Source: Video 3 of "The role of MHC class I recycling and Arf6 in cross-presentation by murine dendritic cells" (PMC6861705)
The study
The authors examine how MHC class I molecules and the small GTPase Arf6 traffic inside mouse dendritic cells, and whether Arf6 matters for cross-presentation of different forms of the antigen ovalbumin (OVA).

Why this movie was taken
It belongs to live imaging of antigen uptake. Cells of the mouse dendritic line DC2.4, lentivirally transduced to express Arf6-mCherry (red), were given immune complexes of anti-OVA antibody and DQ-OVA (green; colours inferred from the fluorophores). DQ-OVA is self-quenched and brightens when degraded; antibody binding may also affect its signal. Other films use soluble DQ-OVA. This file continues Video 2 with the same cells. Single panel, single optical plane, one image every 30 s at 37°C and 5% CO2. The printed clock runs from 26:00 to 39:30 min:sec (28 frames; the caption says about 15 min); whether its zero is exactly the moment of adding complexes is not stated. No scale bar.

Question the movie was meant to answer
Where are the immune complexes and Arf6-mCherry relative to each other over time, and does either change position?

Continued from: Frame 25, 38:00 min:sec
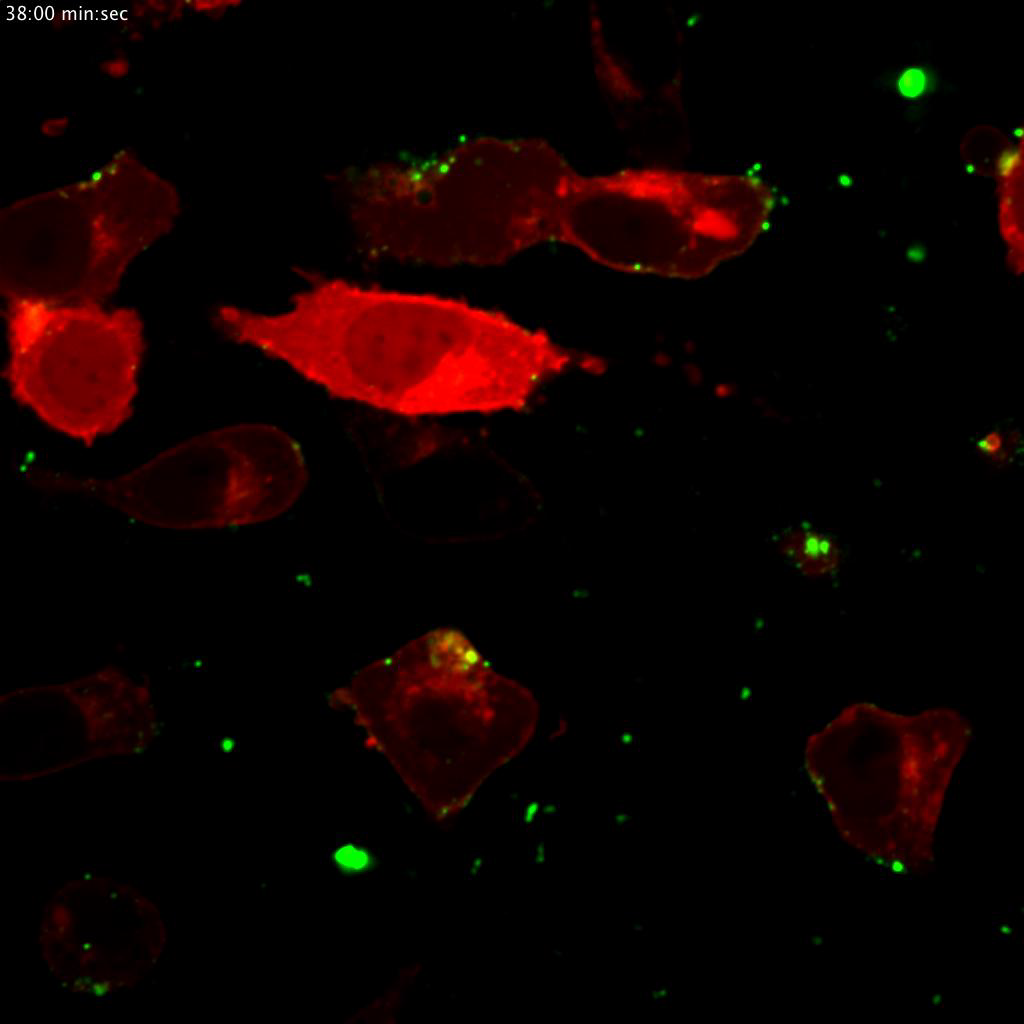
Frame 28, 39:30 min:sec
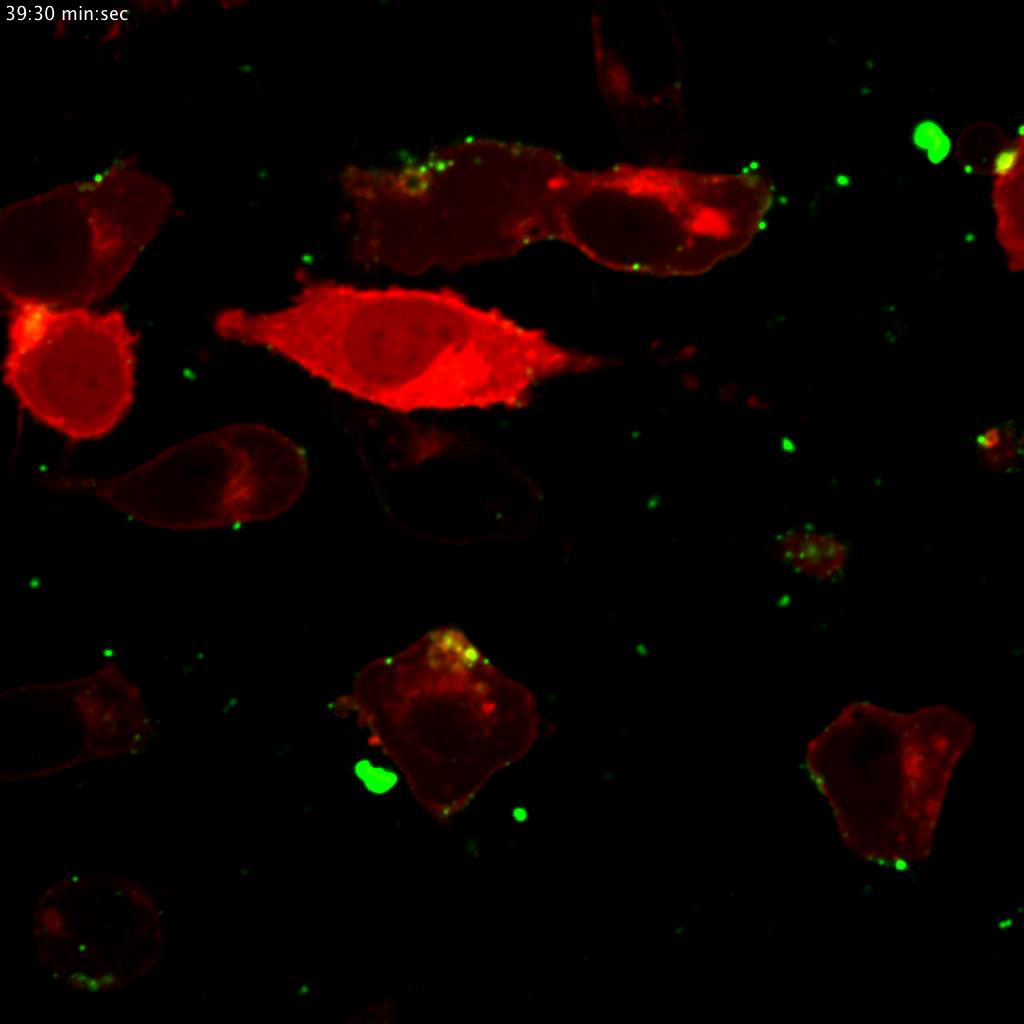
The dendritic cells end the film with most complexes still at their margins, while antigen and Arf6 come together around one vacuole. In the dotted elongated cell, the vacuole already carries an Arf6 rim at 38:30, with DQ-OVA mainly on the side facing the mixed patch. Between 38:30 and 39:30 DQ-OVA rises about fivefold and spreads around the whole rim, and Arf6 there nearly doubles. Antigen-bearing endosomes may be docking or fusing with it. Because signal also rises over its centre and it lies nearer the patch, an altered slice through its cap could give the same ring.

The shared patch at the strongly expressing round cell's contact reaches its brightest DQ-OVA. The angular cell's mixed corner persists, and the cell joined to the elongated one keeps its rim dots fixed without obvious Arf6 gathering. The weakly expressing round cell's inner dot remains deep inside.

In the small cell profile between the angular and edge-cut cells, two bright DQ-OVA spots fade from 39:00 as more Arf6-positive area appears, suggesting a different slice more than antigen loss. A large aggregate beside the angular cell shifts between 39:00 and 39:30, so capture is not established. The teardrop cell's underside dot is bright again in the same place, favouring focal movement over uptake, and the spindle cell's beaded tip is a continuous taper again, with no piece visibly pinched off.

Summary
Dendritic cells generally bind antibody-opsonised antigen through Fcγ receptors, internalise it and degrade it, and some peptides reach MHC I. Arf6 regulates surface membrane, actin and endosomal recycling.

From 26:00, Arf6-mCherry marks these cells' plasma membranes and juxtanuclear patches, probably recycling endosomes, while DQ-OVA complexes stud the margins. Many dots hold their places through 39:30 as free complexes drift by, which fits tethering. A very large aggregate, or several alike, lingers near the angular cell from 29:00 to 33:00, touches its tip and leaves; a smaller one touches and leaves at 37:00. Dots on the teardrop and angular cells dim and return in place, favouring focal shifts. A deposit in the left-hand edge-cut cell never regains its early brightness, so dispersal, degradation and defocus all remain possible there.

The angular cell's corner keeps Arf6 and DQ-OVA together throughout, and its DQ-OVA signal climbs by nearly half while Arf6 signal falls. The preceding film shows this corner filling as a looped protrusion retracts. DQ-OVA also appears in an Arf6-rich patch where two cells touch. The dotted elongated cell's scattered dots thin out as the plane apparently moves into its interior, and by 39:30 both markers ring a vacuole. Degradation cannot be read from brightness, and MHC I and cross-presentation were not imaged.

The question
The movie answers it partly. Most complexes sit at margins without obvious Arf6 enrichment and barely move. A minority share compartments with Arf6: the angular cell's corner and the right-hand edge-cut cell's spot (26:00–39:30), the contact patch (from about 30:00) and the vacuole ring (39:00–39:30). Arf6's main distribution stays broadly stable, and no wave of it toward docked complexes is visible. One DQ-OVA dot in the weakly expressing round cell does shift inward, from about 15% to 60% of the cell's diameter from its starting rim between 26:00 and 36:30, then holds there without visible Arf6 enrichment. Overlap in one plane does not show that Arf6 drives uptake. Elsewhere, Arf6 activation peaks within about two minutes of particle binding (PMC6539230), so long-docked complexes may be past it, and Arf6-mCherry does not report activation.

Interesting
1. The inward dot fades to near invisibility at 27:00–27:30, then brightens from 31:30. It may be an endosome whose antigen dequenches, or a spot returning to focus. Its path is traceable in every image, but identity through the faint period and internal location have only moderate confidence. Fast 3D tracking with an acid quench or surface-antibody label would test this.

2. Where the strongly expressing round cell meets its upper neighbour, DQ-OVA rises more than tenfold from 30:00 to 39:30 as the Arf6-rich patch grows. Bleed-through is unlikely, because equally saturated Arf6 in the spindle-shaped cell shows almost no DQ-OVA signal. Whether antigen gathers there or enters focus is open; Z-stacks and separately labelled cells would help.

3. A thin, rounded, Arf6-lined outline appears beside the right-hand edge-cut cell from about 30:30 and persists to 39:30, next to its shared spot and enclosing a faint DQ-OVA dot. It could be a bleb, a large vacuole or a neighbouring cell entering focus; confidence is low. Z-stacks with membrane and actin markers, plus myosin inhibition, would distinguish these.

